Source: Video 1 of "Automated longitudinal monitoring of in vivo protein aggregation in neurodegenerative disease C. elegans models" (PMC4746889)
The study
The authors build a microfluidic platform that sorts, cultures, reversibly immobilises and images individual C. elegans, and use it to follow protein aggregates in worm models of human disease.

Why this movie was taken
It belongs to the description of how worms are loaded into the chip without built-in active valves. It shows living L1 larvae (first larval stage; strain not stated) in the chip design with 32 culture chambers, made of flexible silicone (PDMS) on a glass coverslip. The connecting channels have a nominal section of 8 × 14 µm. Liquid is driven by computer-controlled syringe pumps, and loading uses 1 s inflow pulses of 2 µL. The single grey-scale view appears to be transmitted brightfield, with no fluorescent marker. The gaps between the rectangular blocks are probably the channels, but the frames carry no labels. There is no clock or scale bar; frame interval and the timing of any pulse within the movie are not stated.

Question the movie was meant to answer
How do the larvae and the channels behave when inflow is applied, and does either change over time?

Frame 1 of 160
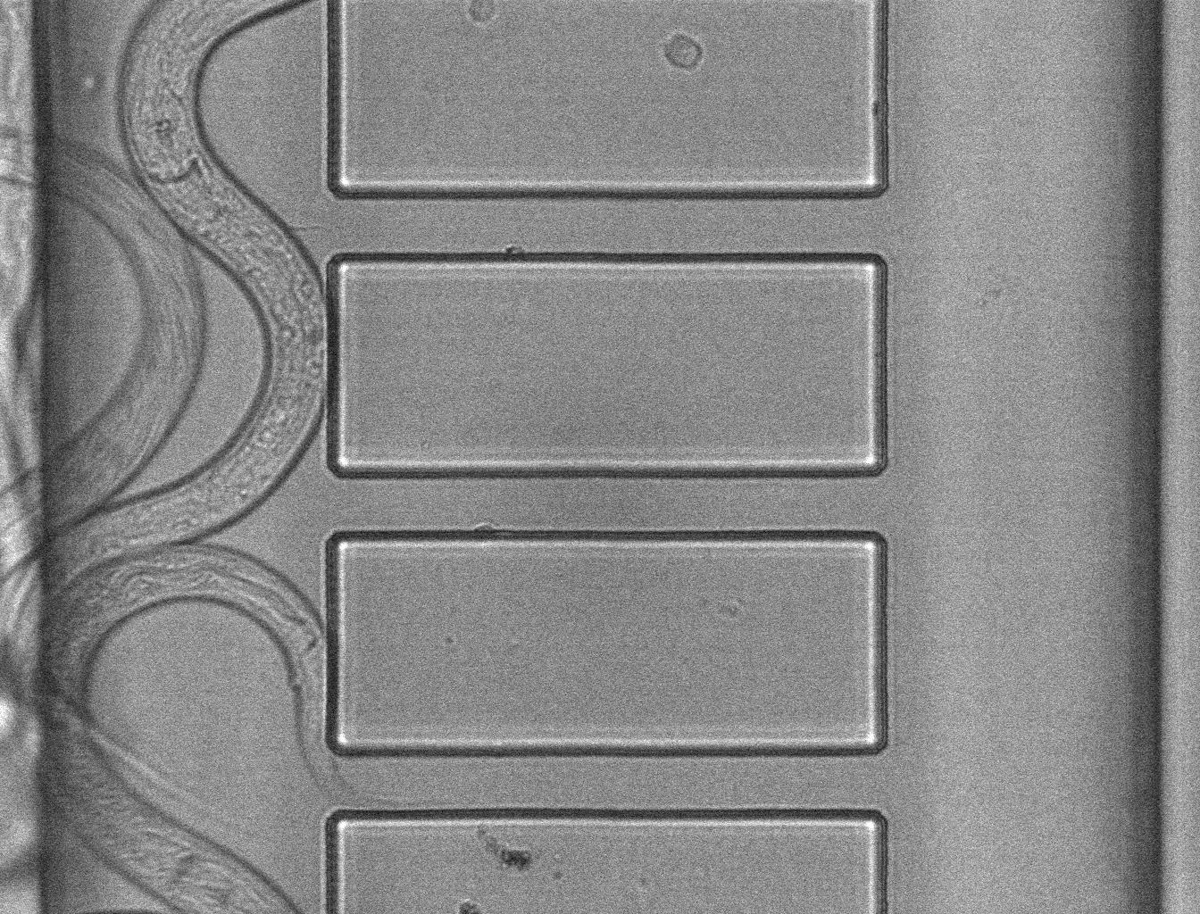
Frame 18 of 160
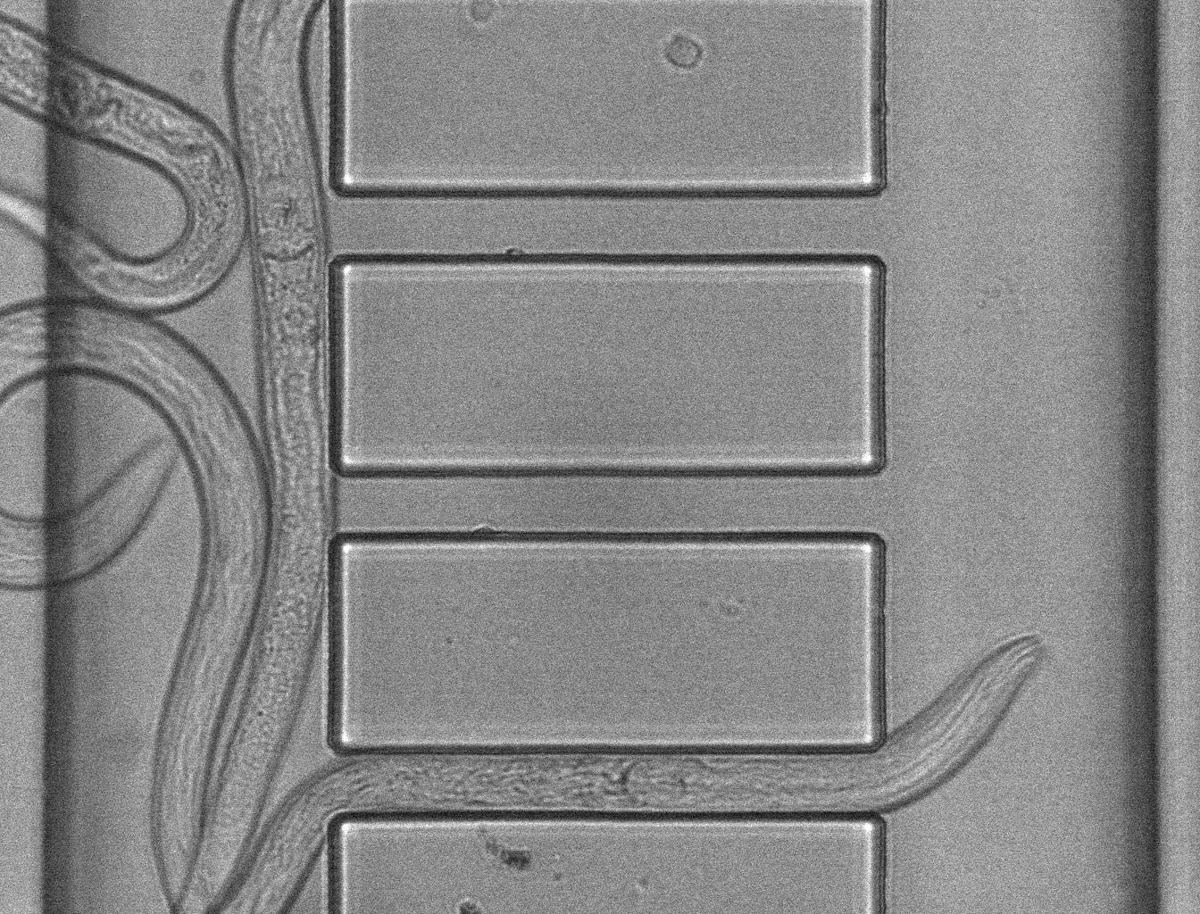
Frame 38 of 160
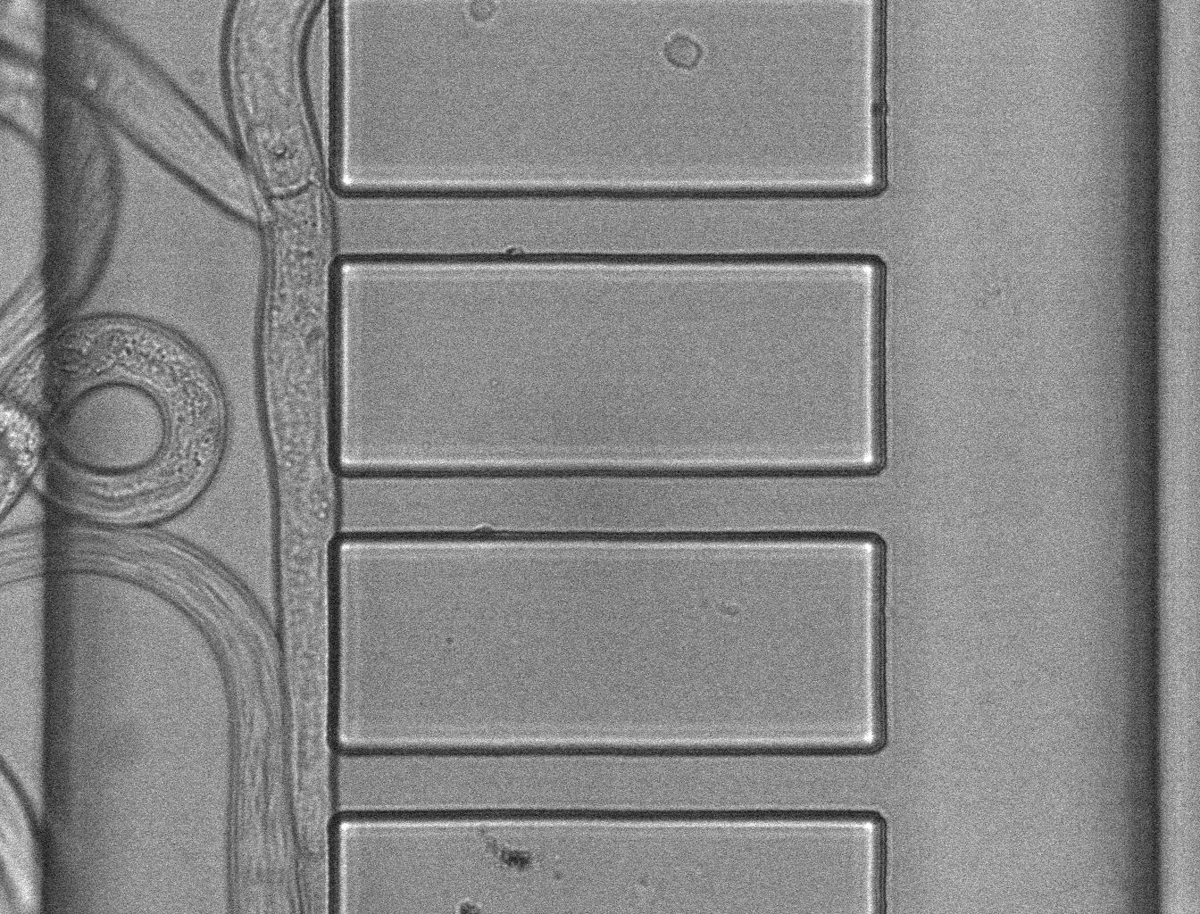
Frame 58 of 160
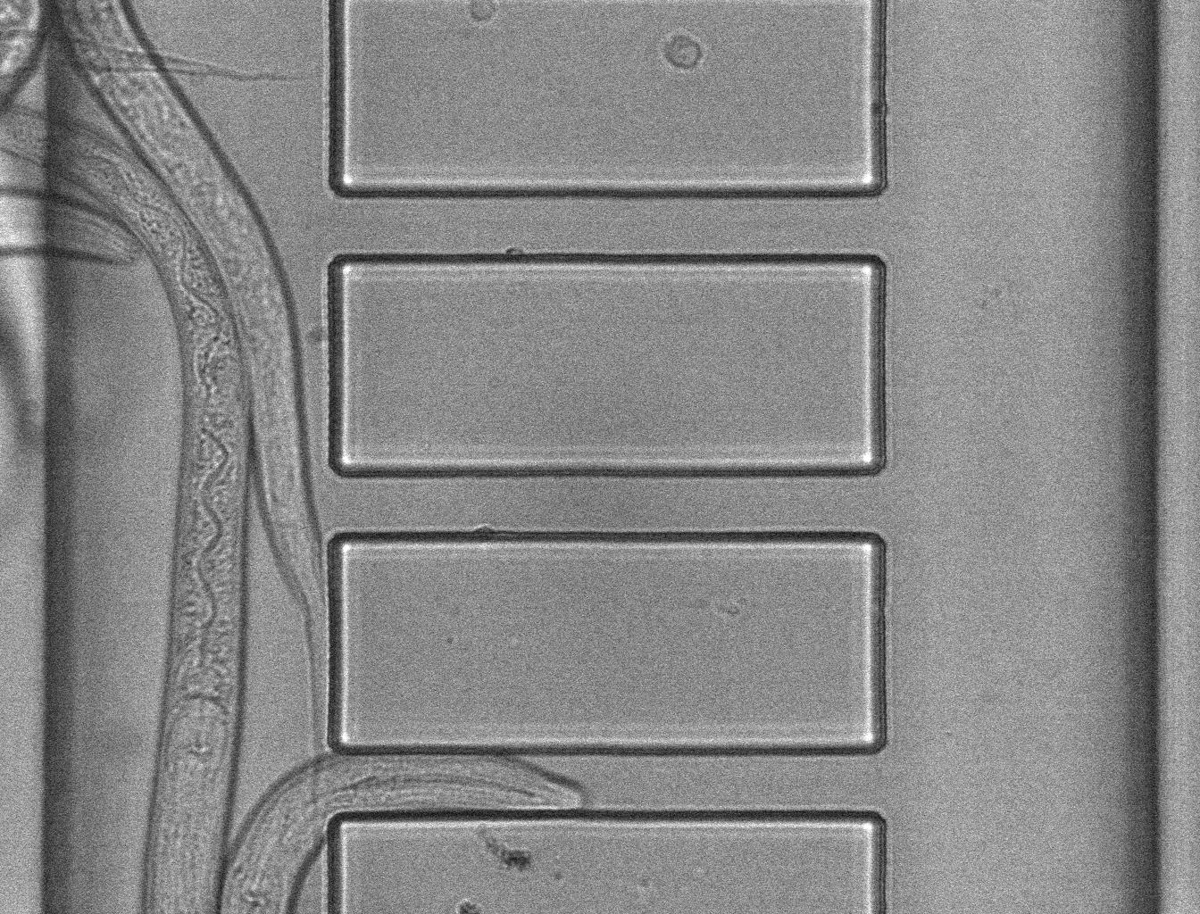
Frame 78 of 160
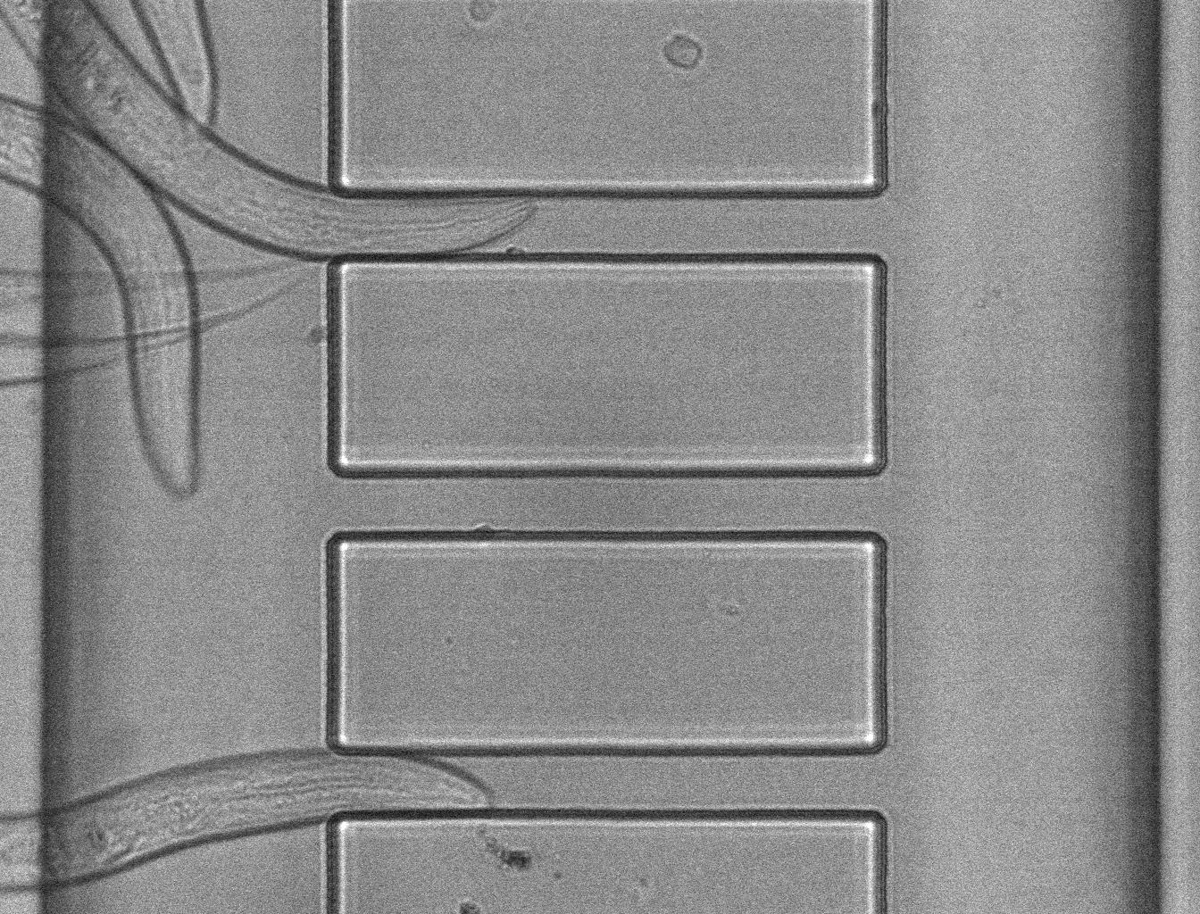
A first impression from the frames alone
Gates swell and relax together, and most crossings fall in a swelling phase. Seen: the three gates widen and narrow in step whether or not a larva is inside. They widen to about 7% by frame 26, again near frames 50 and 65, return to the starting width at frames 85-103, then jump at 103-106. The narrow spell has only probing and retreat. Four of the five clear or probable crossings fall during a widening. Inference: shared fluid pressure both opens the elastic gates and drives the animals, so gate width could serve as a built-in pressure gauge. Established: PDMS channels deform under pressure. Five crossings are few, and no pulse marker exists.

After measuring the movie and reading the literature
Soft worm gates swell and narrow together
In one movie, all three soft rubber gates of a worm-loading chip widen and narrow in near-perfect step whether or not a worm is inside, as expected if fluid pressure deforms the rubber, but three clear worm crossings are too few to show that a widening gate is what lets worms through.

What cannot be tested comes first. The movie has no pump log, pressure reading, worm-free control or focus record, and the paper's only other video has no gates. The cause is inferred, from one movie.

Young worms are loaded into this chip through soft gates meant to open when liquid is pushed in. All three gates measured swell and narrow together, with correlations of 0.99-1.00, and 0.999 for two of them when both are empty. Worms are therefore not prying them open. Width rises about 6% by frame 26, peaks again near 50 and 64, returns to its start at 84-103, jumps 5.5% by 106, and reaches +17% at 147. Blocks shrink about fixed centres and the side bands move inward while surface marks stay still. Fluid pressure deforming the rubber explains this best. Focus is less likely but not excluded: the dark edge band thickens mildly with width.

The link to crossings is weaker. Three of three clear crossings fall in or at the end of widening, but a fourth, probable one at frame 157 falls in narrowing. The shift test gives p = 0.03 with three and about 0.1 with four. Absolute width does not predict crossing. Fifteen of 24 gate occupations, mostly failed probes, also end wider than they began. Both ends of a gate swell nearly alike, so width is a poor guide to the pressure difference that pushes a worm.

The timing is mixed. Only one of five longer falls reaches resting width; it takes 18 frames. The others stop at a raised level or are cut off. Three of six larger rises are fast and three are slow, so I dropped a general claim of fast opening and slow closing. A slow pump ramp could explain the slow parts.

The source paper already states the mechanism and illustrates it from this movie. It says each channel returns to shape immediately, which this trace does not show. The panel labelled "section decrease" resembles frames 20-21, when the gates were still widening, and its gate is about 6% wider than in the starting panel. That match is by eye and its time label does not fit the other panels' clock, so it is a caution only.

Slow settling of PDMS channels under syringe pumps is established. What remains new is a measured trace for this chip. Pump logs, a worm-free run and many more crossings would settle the rest.

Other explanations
1) Focus change, about 8%. Against: fine contrast does not follow width (r = -0.01); digital blur to sigma 4 changes width by only 0.2-0.5 px; edge shifts are unequal in x and y. For: dark-band thickness does follow width mildly (r = 0.51), edge contrast r = 0.30, and digital blur is not optical defocus.
2) Drift or magnification, under 2%: marks and block centres stay still.
3) Worms wedging gates open, under 3%: empty gates swell equally.
4) Worm jams raising pressure after about frame 134, about 25% as a contributor to the late +17%; not separable from pumping.
5) Crossing-phase link by chance or by selection after seeing the data, about 55%: 3-4 events, and 15 of 24 occupations widen anyway.
6) Slow narrowing reflects the pump command, not elastic relaxation: about 40%, untestable here.

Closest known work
Nearest opened: PMC4746889 (source): same mechanism, same movie. New here: the measured trace, step between 3 of 3 gates including empty ones, and the timing of one full return to resting width.
PMC10673418 (opened): PDMS channels of about 18-95 um widen 7-20% at 100 uL/h and settle over tens of seconds under a syringe pump, fitted by a resistance-compliance model. Same physics and similar widening; differs in having no worms and steady imposed flow. This leaves little new in physics.
Not opened, abstract only: PMC6274506 (PDMS bulging around obstacles), PMC12728206 (elastic elements changing flow), PMC8327290 (C. elegans larval trap channels with an active hydraulic valve).

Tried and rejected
Drift and magnification; focus (contrast, blur and sharpening; two weak measures still lean towards it: r = 0.51 and 0.30); repeated frames (minimum difference 16 grey levels); delay between gates (best lag 0); occupancy as cause; absolute width as predictor of crossing. Dropped after recheck: a general claim of fast opening and slow closing, because three of six larger rises are slow. Caution: side-band and block-end trackers clip after about frame 137, so only gate widths are used there. The occupation count is an intensity threshold, may merge visits or worms, and was not checked one by one.

